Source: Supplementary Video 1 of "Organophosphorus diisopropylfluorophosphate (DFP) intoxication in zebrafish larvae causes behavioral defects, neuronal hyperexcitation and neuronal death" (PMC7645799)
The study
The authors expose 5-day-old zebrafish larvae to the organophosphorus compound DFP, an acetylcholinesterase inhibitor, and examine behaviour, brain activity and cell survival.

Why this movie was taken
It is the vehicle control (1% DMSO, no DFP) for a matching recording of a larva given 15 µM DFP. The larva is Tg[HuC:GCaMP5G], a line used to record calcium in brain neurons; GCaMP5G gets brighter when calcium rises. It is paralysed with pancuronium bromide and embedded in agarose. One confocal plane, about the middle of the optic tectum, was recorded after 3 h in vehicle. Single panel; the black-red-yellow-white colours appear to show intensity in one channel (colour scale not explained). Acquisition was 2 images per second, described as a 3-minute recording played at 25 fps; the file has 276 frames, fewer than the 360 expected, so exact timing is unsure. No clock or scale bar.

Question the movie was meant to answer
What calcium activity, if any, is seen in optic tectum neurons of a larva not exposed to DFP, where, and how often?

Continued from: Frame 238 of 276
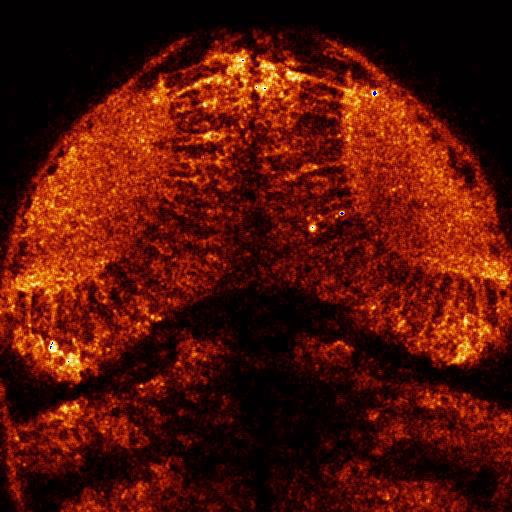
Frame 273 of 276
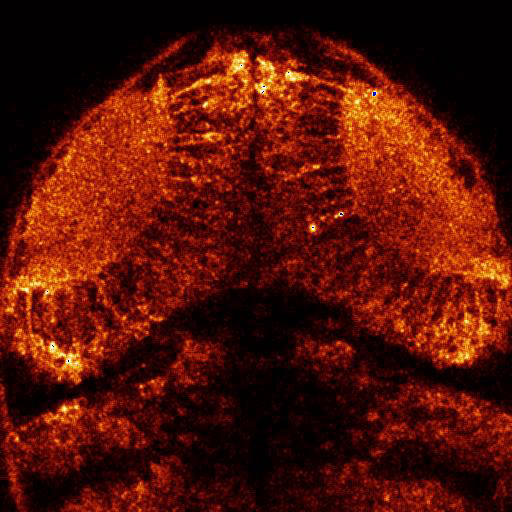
The front right tectal neuropil now shows a weak local calcium rise, about 55 s after the one strong burst on that side at the stated rate and about 38 s after a smaller one. Both tecta rest for roughly 14 s beforehand, with nothing more than brief flickers. GCaMP5G then brightens by about a fifth within one image, 0.5 s, from the front border of the cell-body layer out toward the outer edge. The rise is diffuse and covers a broad area, so a scattered or weak group of axon terminals or dendrites may be active. The left neuropil stays at baseline, again suggesting side-specific input, and nearby neurites keep similar sharpness, making a focus shift a poor explanation. Fading within seconds would confirm it.

No cell body clearly flashes. The round cell and beaded neurite right of the midline stay bright, but over minutes the cell has grown slowly brighter while the neurite's brightest bead has dimmed. Such opposite, gradual changes fit slow drift of the plane better than firing. The left tectum does not re-ignite after its sixth strong burst, so its activity remains episodic rather than escalating.

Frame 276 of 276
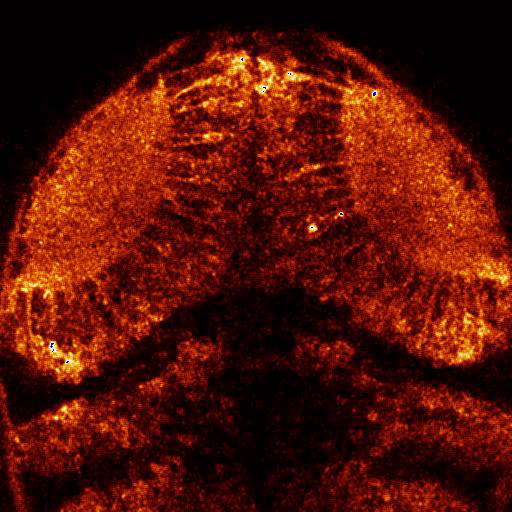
The right tectal neuropil's weak calcium rise fades over about 1.5 s at the stated rate, supporting a brief local transient. GCaMP5G is still raised after 0.5 s, then declines in place, leaving at most a slight excess near the front border of the cell-body layer as the recording ends. The left neuropil does not surge.

The round cell right of the midline loses its saturated centre in one image and regains it in the next, while its average brightness changes little, so this is not firing.

This larva therefore shows six strong local neuropil bursts in roughly 138 s, five left and one right, plus at least five weak ones, three left and two right. They last seconds, sit in the front and middle outer neuropil, and never become a tectum-wide discharge. Several were followed by brief calcium rises in a few tectal cell bodies, so some tectal neurons probably fired, but most in this plane stayed dim. Excitation is probably kept local by working acetylcholinesterase and inhibition, but one control larva cannot test that.

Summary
In the larval tectum, retinal axons and other inputs contact tectal dendrites in the neuropil, while most tectal cell bodies lie in the inner periventricular layer. Firing admits calcium and brightens GCaMP5G; clearance and slow sensor decay then dim it. In this control larva the tectum was mostly at rest, interrupted by brief, one-sided neuropil bursts. At the stated two images per second, strong bursts began on the left at about 36 s, on the right at 81 s, then on the left at 85, 90, 111 and 115 s, the last seeming to shift backward along the outer edge. Weaker rises appeared on the left at about 11, 62 and 65 s and on the right at 98 and 136 s. Most bursts faded within about 2 s, the shifting one within about 4 s. After several strong bursts a few tectal cell bodies also rose briefly. None became a tectum-wide discharge, consistent with working acetylcholinesterase and inhibition, which this movie does not test.

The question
The movie answers this fairly well for one larva and one plane. Where: calcium rises sit mainly in the outer neuropil, from the front to about two thirds of the way back, on one side at a time. How often: six strong bursts in roughly 138 s, five left and one right, or two to three per minute, and at least five weaker ones of about 15 to 35 per cent, three left and two right. Strong rises begin at frames 73, 163, 171, 181, 223 and 231; weak ones near 23, 124, 131, 196 and 273, with a fainter possible one at 35. The rate depends on uncertain timing. Cell bodies: at least four left tectal cells rose by about 60 to 115 per cent, around frames 74, 172, 225 and 233, usually one image after the neuropil, and two of them rose more than once. Whether this is spiking is likely but not proven, and GCaMP5G can miss single spikes. One brief brightening of both sides, at frames 45–46, came with blurring and is probably mostly tissue movement.

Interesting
First, during the burst at frames 231–238, neuropil further back lit up as the first patch faded. This could be activity moving across the retinotopic map, or two separate bursts; I am moderately sure of the shift, unsure of its cause. In other work, spontaneous tectal assemblies persist after the eyes are removed (PMC6021757), so retinal drive cannot be assumed. Faster imaging in darkness, with retinal input silenced, would separate the two.

Second, most strong left bursts lit an outer patch and a weaker inner band beside the cell-body layer with a dimmer zone between, clearest at frame 171; the first, at 73, showed no such band. Different synaptic layers may be recruited to different degrees. I am fairly sure of the bands, unsure which cells carry them; GCaMP restricted to retinal axons or to tectal neurons would tell.

Third, one cell behind the right tectum, probably in the cerebellum or hindbrain, climbed to about three times its resting signal and stayed high for roughly 20 s (frames 174–214), quite unlike the brief tectal bursts. Sustained firing is likeliest, but abnormal calcium handling in a stressed cell is possible; electrical recording, or repeat imaging to see whether it recurs, would distinguish them.

